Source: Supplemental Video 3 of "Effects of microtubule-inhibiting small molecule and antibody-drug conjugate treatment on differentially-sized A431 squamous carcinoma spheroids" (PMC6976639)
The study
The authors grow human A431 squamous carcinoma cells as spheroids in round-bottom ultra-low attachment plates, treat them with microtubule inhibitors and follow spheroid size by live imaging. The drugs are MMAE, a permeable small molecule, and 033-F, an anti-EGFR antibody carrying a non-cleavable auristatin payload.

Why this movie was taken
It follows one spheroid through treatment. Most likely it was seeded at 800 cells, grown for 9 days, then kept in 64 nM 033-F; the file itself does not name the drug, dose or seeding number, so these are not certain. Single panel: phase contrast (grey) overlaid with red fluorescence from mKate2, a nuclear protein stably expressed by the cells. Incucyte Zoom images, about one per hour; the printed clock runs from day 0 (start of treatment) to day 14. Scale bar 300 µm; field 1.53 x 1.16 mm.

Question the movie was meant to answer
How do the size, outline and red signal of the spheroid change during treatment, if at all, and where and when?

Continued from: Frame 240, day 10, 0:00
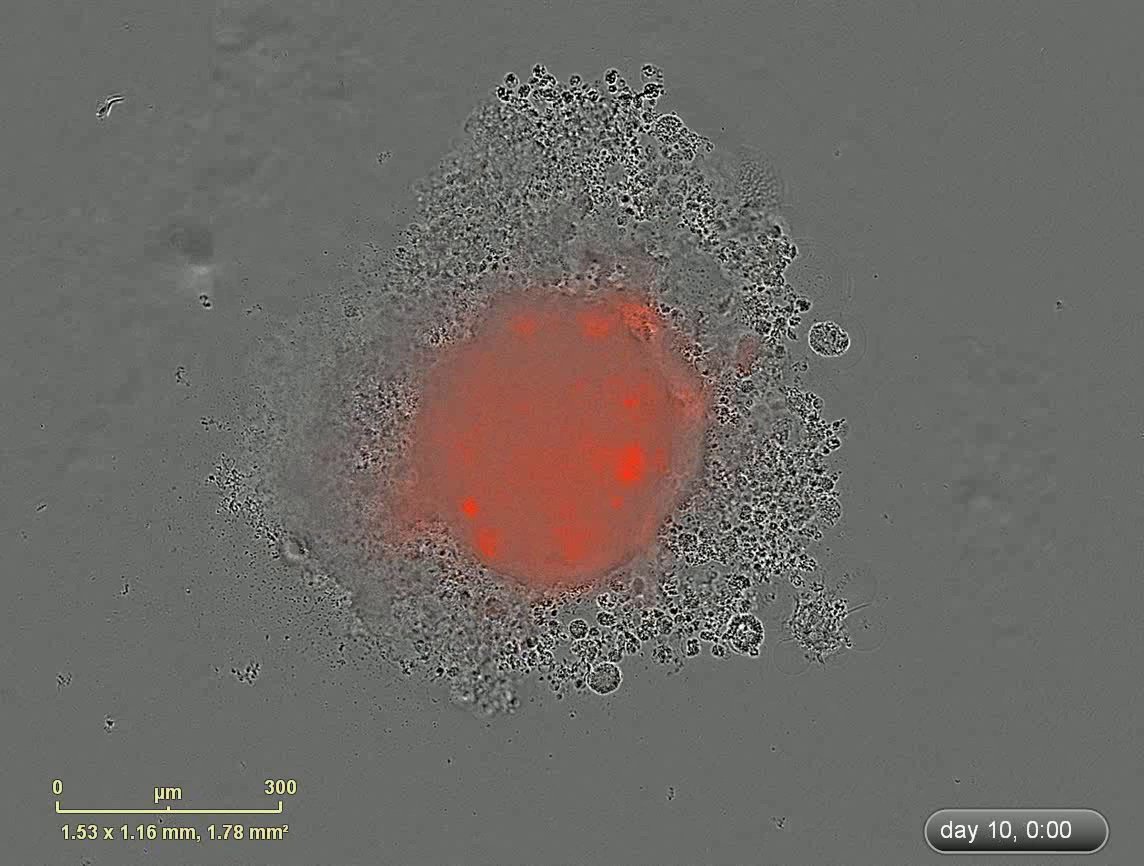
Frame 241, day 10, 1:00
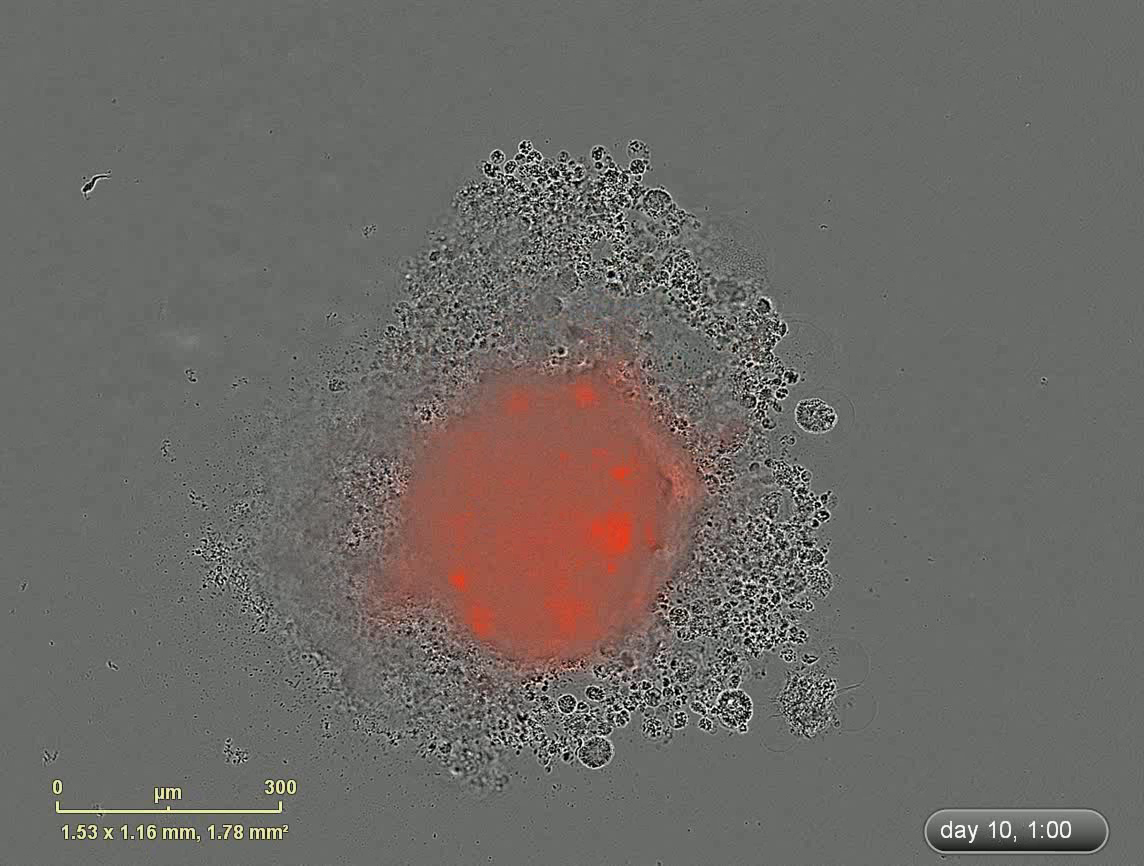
The spheroid's core and its dead-looking shell stay loosely joined, with no measurable erosion over this hour. The mKate2-positive body still spans about 385 by 405 µm. The body, shell, the large granular cell on the upper rim and nearby loose debris all move together by roughly 100 µm with little deformation, so this is drift or a stage offset, not cell migration. The shell has enough cohesion, or was disturbed gently enough, not to scatter. Once that shift is removed, the main mKate2 clusters turn by no more than a degree or two, so the core's rotation is not resolved here.

On the peeling flank, the bright patch that had not followed the turn dims sharply, and the shed lump fades further to a faint haze. Dying cells there may be leaking or degrading the reporter, but the focal depth has also changed. The edge ridge sharpens again beside a dark crevice, while the largest cluster broadens; both fit a changed view of folded tissue better than renewed expression.

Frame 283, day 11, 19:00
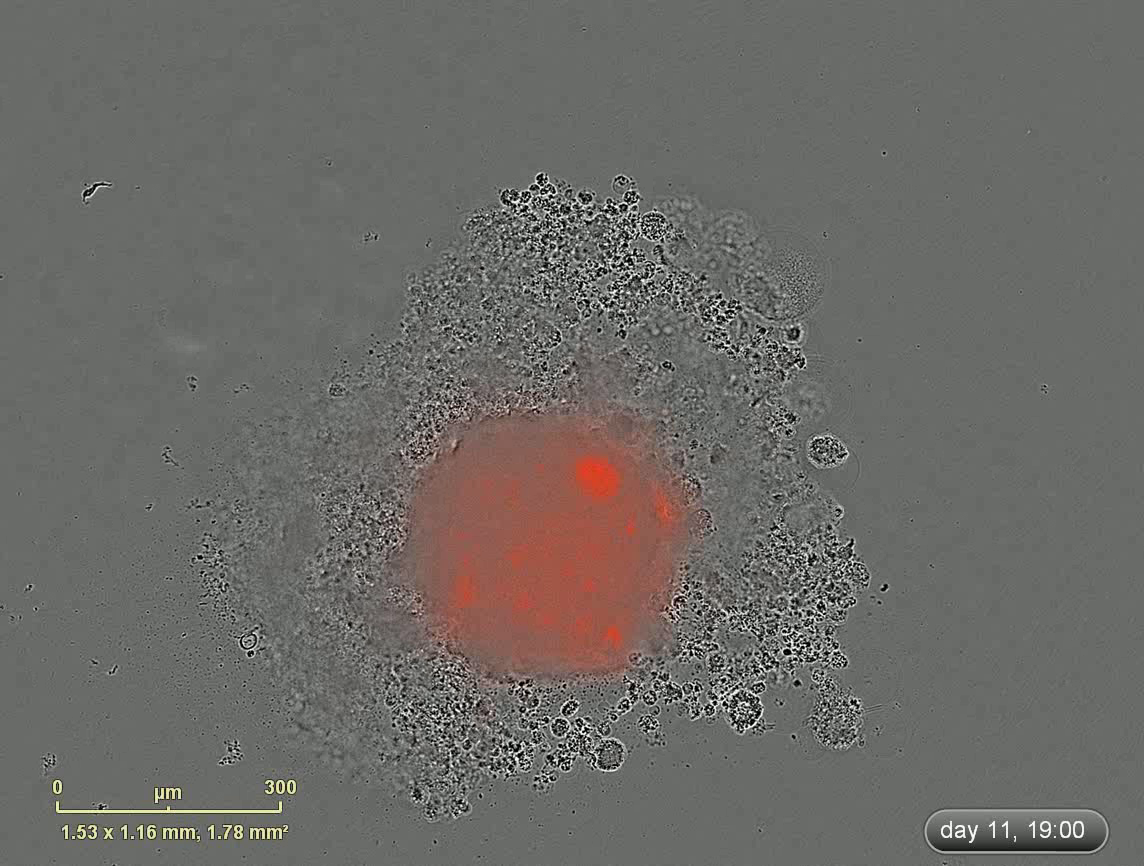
The spheroid's core keeps shrinking slowly as its ragged edge is lost. The mKate2-positive body falls from about 385 by 405 to roughly 375-380 µm across by day 10, 15:00, then to 370 by 355 µm or slightly less. Total loss is about 18% of projected area, at a steady 20 µm or so of diameter per day. The reporter-positive fringe and edge ridge mostly disappear early, leaving a rounder core. Peripheral cells probably lose the reporter or detach, though neither step is seen, and the earlier shed lump is no longer identifiable.

Several mKate2 clusters turn together by about 20° relative to a shell that does not turn, nearly all by day 10, 21:00, supporting weak anchorage. The main cluster also slides inward across the body, so some tilting probably accompanies the turn. After that the pattern holds or changes too much to follow. Persisting patches show retained reporter, not viability.

In the shell, pale swollen bodies become visible on the upper flank from about day 10, 22:00, ending with a thin-edged, granular one about 100 µm wide. It is probably a lysing cell or cluster, though focus may have helped reveal it.

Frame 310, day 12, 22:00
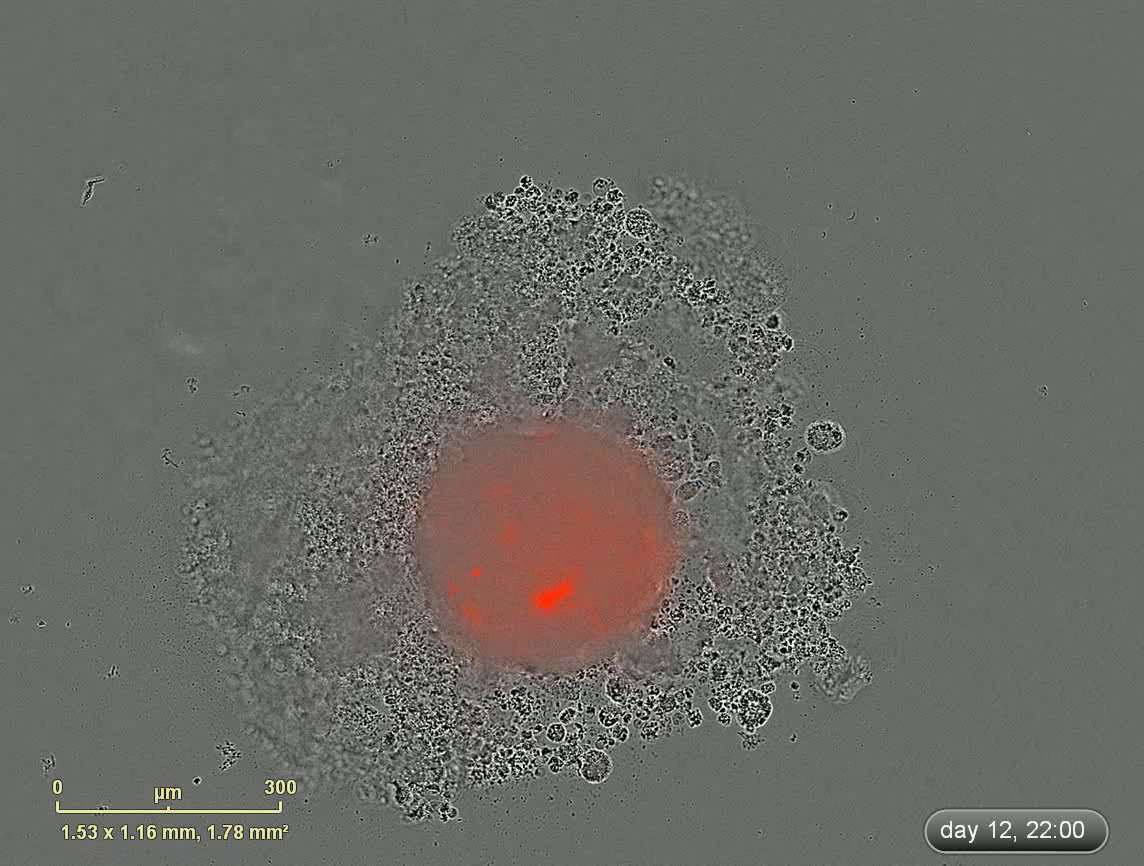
The spheroid's core is still shrinking inside its dead-looking shell. Its mKate2-positive body goes from about 370 by 355 to 340 by 330 µm, roughly 13% less projected area. Individual steps are small, but the trend of about 20 µm of diameter per day is steady, so peripheral cells are still being lost or losing their reporter.

The large mKate2 cluster on the upper flank persists through day 12, 4:00, then fades within about four hours, and a different cluster sharpens in the lower half as the angular outline becomes round. The first fades almost in place instead of travelling to the edge, and fainter spots beside it keep their positions. A rolling core should carry them all along, so a shift in the focal depth through the body is more likely, with reporter loss from the first cluster also possible. The new cluster sharpens and brightens through 22:00, probably nuclei coming into better view rather than renewed expression, though growth of a surviving group cannot be excluded.

In the shell, the pale, thin-edged body on the upper flank loses its distinct granular form, and another below ends smaller and ragged. Both are probably lysed remnants collapsing, while the large granular cell on the upper rim persists.

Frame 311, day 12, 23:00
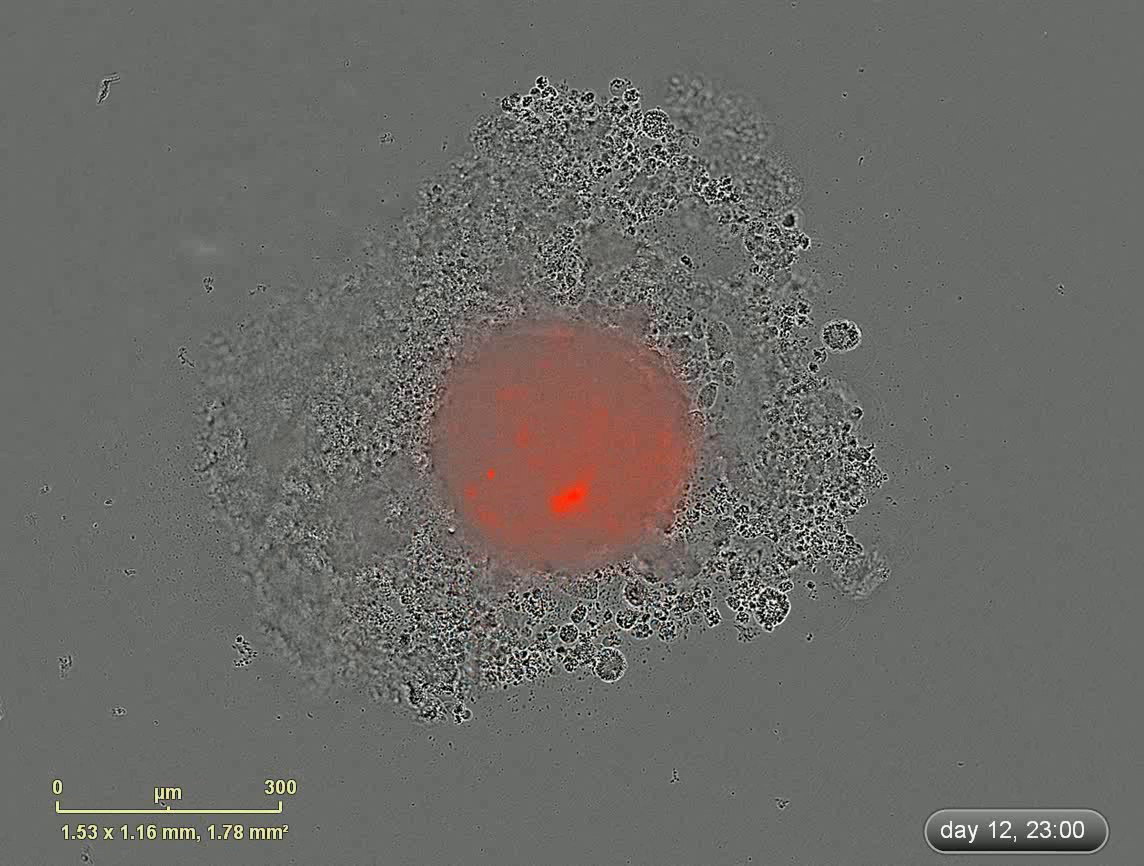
The spheroid does not measurably change over this hour: its inner body still spans about 345 by 340 µm, and the dead-looking shell keeps its shape around it. The body, shell, the large granular cell on the upper rim and even distant loose debris all shift together by about 135 µm without deforming. This points to a stage or plate offset more than fluid carrying the tissue, and certainly not to cell migration.

Once that shift is removed, the large mKate2 cluster and the smaller spots beside it keep their places and nearly their strength, so the core neither turns nor tilts within the shell here, even though the well was probably jolted. A poorly anchored core can evidently rest stably between turns. The stable pattern also means that no reporter loss or new expression is resolved. The remaining nuclei, alive or not, change over many hours, too slowly to show here.

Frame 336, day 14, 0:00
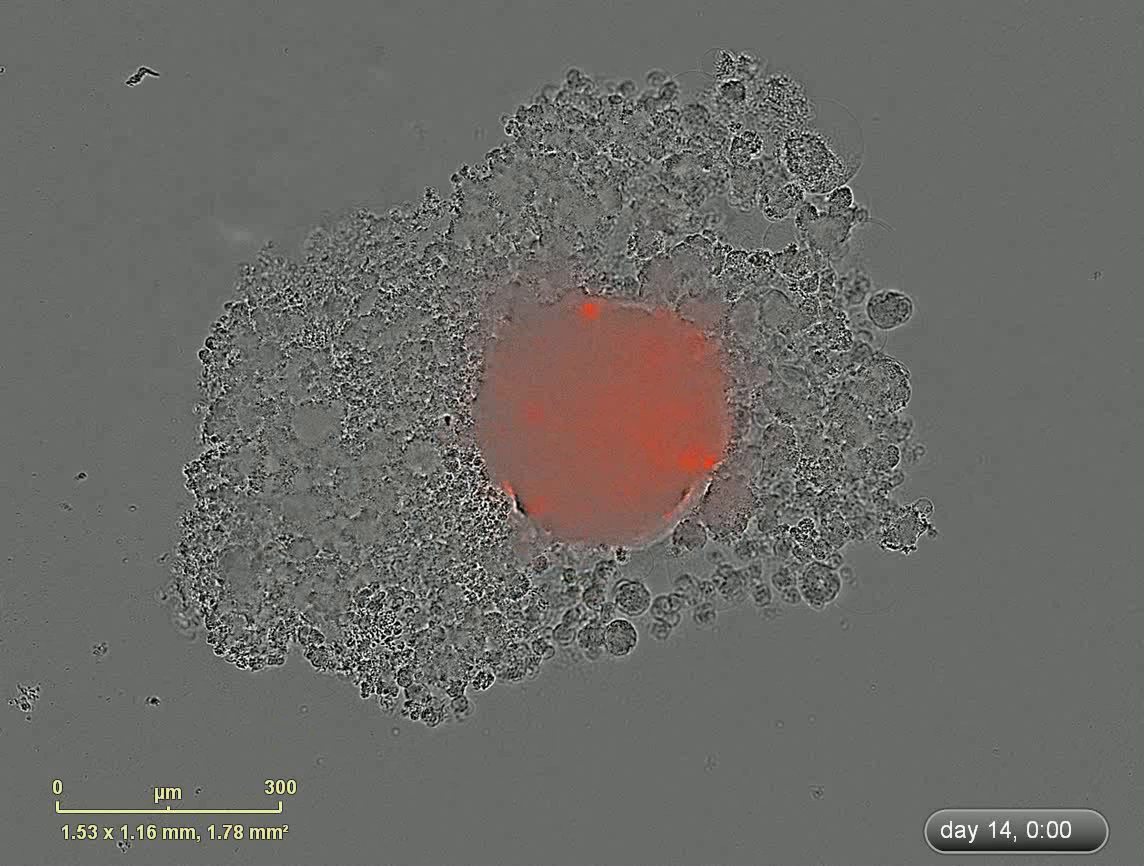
The spheroid's inner body has nearly stopped shrinking, at about 340 by 330 µm, while its dead-looking shell keeps slumping. The diameter now falls by no more than a few micrometres per day, against about 20 on the days before. Either the cells that could fail are gone, or the rest are quiescent, spared by the drug, or dead but stable. On the flank opposite the large granular rim cell, the shell edge moves roughly 60 µm farther from the body, mostly by day 13, 14:00, then slows; failing adhesion under gravity explains this better than migration.

Beside the body, a granular, faintly mKate2-positive lump about 70-80 µm wide becomes distinct from 11:00. Narrow crevices open along the lower edge and persist for hours, so the body is probably peeling away from surrounding tissue. The large mKate2 cluster softens and edge clusters sharpen by 11:00 as focus shifts, so neither loss nor new expression is shown. Thin-edged discs up to about 100 µm wide in the shell are probably blebs or ghosts of lysed cells.

Over 14 days, the body lost about 70% of its projected area, mostly from outside in. Whether the remaining mKate2-positive cells live is unknown.

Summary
A431 spheroid cells are held together by adhesion, and division is usually concentrated near the surface. If the drug is 033-F, as is likely, cells should take it up through EGFR and free an auristatin that blocks spindle assembly. The movie shows erosion from outside in, consistent with loss of dividing outer cells, though no mitosis was resolved. The spheroid began compact, about 660 by 615 µm. Rounded cells fringed its edge by 8-15 hours, while the mKate2-positive body gained about 6% in area. From day 1 it shrank steadily, by about 30-35 µm of diameter per day, to about 515 µm at day 4, 14:00, inside a loose, dead-looking shell. That is about one cell diameter of radius a day, as if each lost layer exposed the next. From day 6 the pace fell to about 20 µm per day, and the shell spread widely, probably slumping as junctions failed. The body reached about 390 µm at day 10 and 340 by 330 µm by day 13, then almost stopped shrinking, still compact.

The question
The movie answers this partly. The mKate2-positive body lost about 70% of its projected area, fastest on days 1-5, more slowly on days 6-12, and hardly at all on days 13-14. The outline changed oppositely: smooth at day 0, it became ragged and spread to roughly 1,000 by 900 µm by day 14 as dead-looking cells accumulated, so total outline would misread damage as growth. mKate2 faded from near saturation, at rim as well as centre, to a dim body with a few bright patches. Frames such as day 7, 4:00 are focused on the plate and show no outline. In a companion movie of the study, whose treatment is not named, a similar spheroid doubles in area over 14 days, keeps a smooth edge and bright rim, and dims only centrally. This suggests that erosion and rim fading are treatment effects, and central dimming alone is not. Without confirmed treatments or a viability marker, neither drug causation nor survival of the core is shown.

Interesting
1. The core stays compact while the shell falls apart, and its shrinkage nearly stops around day 13. It could hold quiescent, drug-spared cells, or dead tissue retaining stable mKate2. Its persistence is clear; its viability is unknown. Dissociate it after drug washout and test regrowth, or section it for Ki-67, cleaved caspase-3 and payload.

2. Shell bodies swell to 40-50 µm, and some thin-edged ones reach about 100 µm. One ballooned on day 4 and was lost from view early on day 7; another stood on the rim from day 7, 18:00 to day 14. One thin-edged body appeared within an hour on day 8, held mKate2-channel specks for about three hours and ended ragged. They could be giant cells that slipped out of mitosis, or swollen dying cells and ghosts. I favour death, with moderate confidence. DNA-content staining with a membrane-integrity dye, plus tracking of labelled chromatin, would separate these.

3. Clusters in the core turned together by about 6-8° in the last six hours of day 9 and about 20° more, mostly by day 10, 21:00, relative to a shell that did not turn, and crevices later opened at its edge. The core may be losing its junctions to dying neighbours. In-plane turning is fairly likely; on day 12 one cluster faded in place as another appeared, which fits a focus shift better than rolling. Three-dimensional light-sheet imaging with E-cadherin labelling would test this.

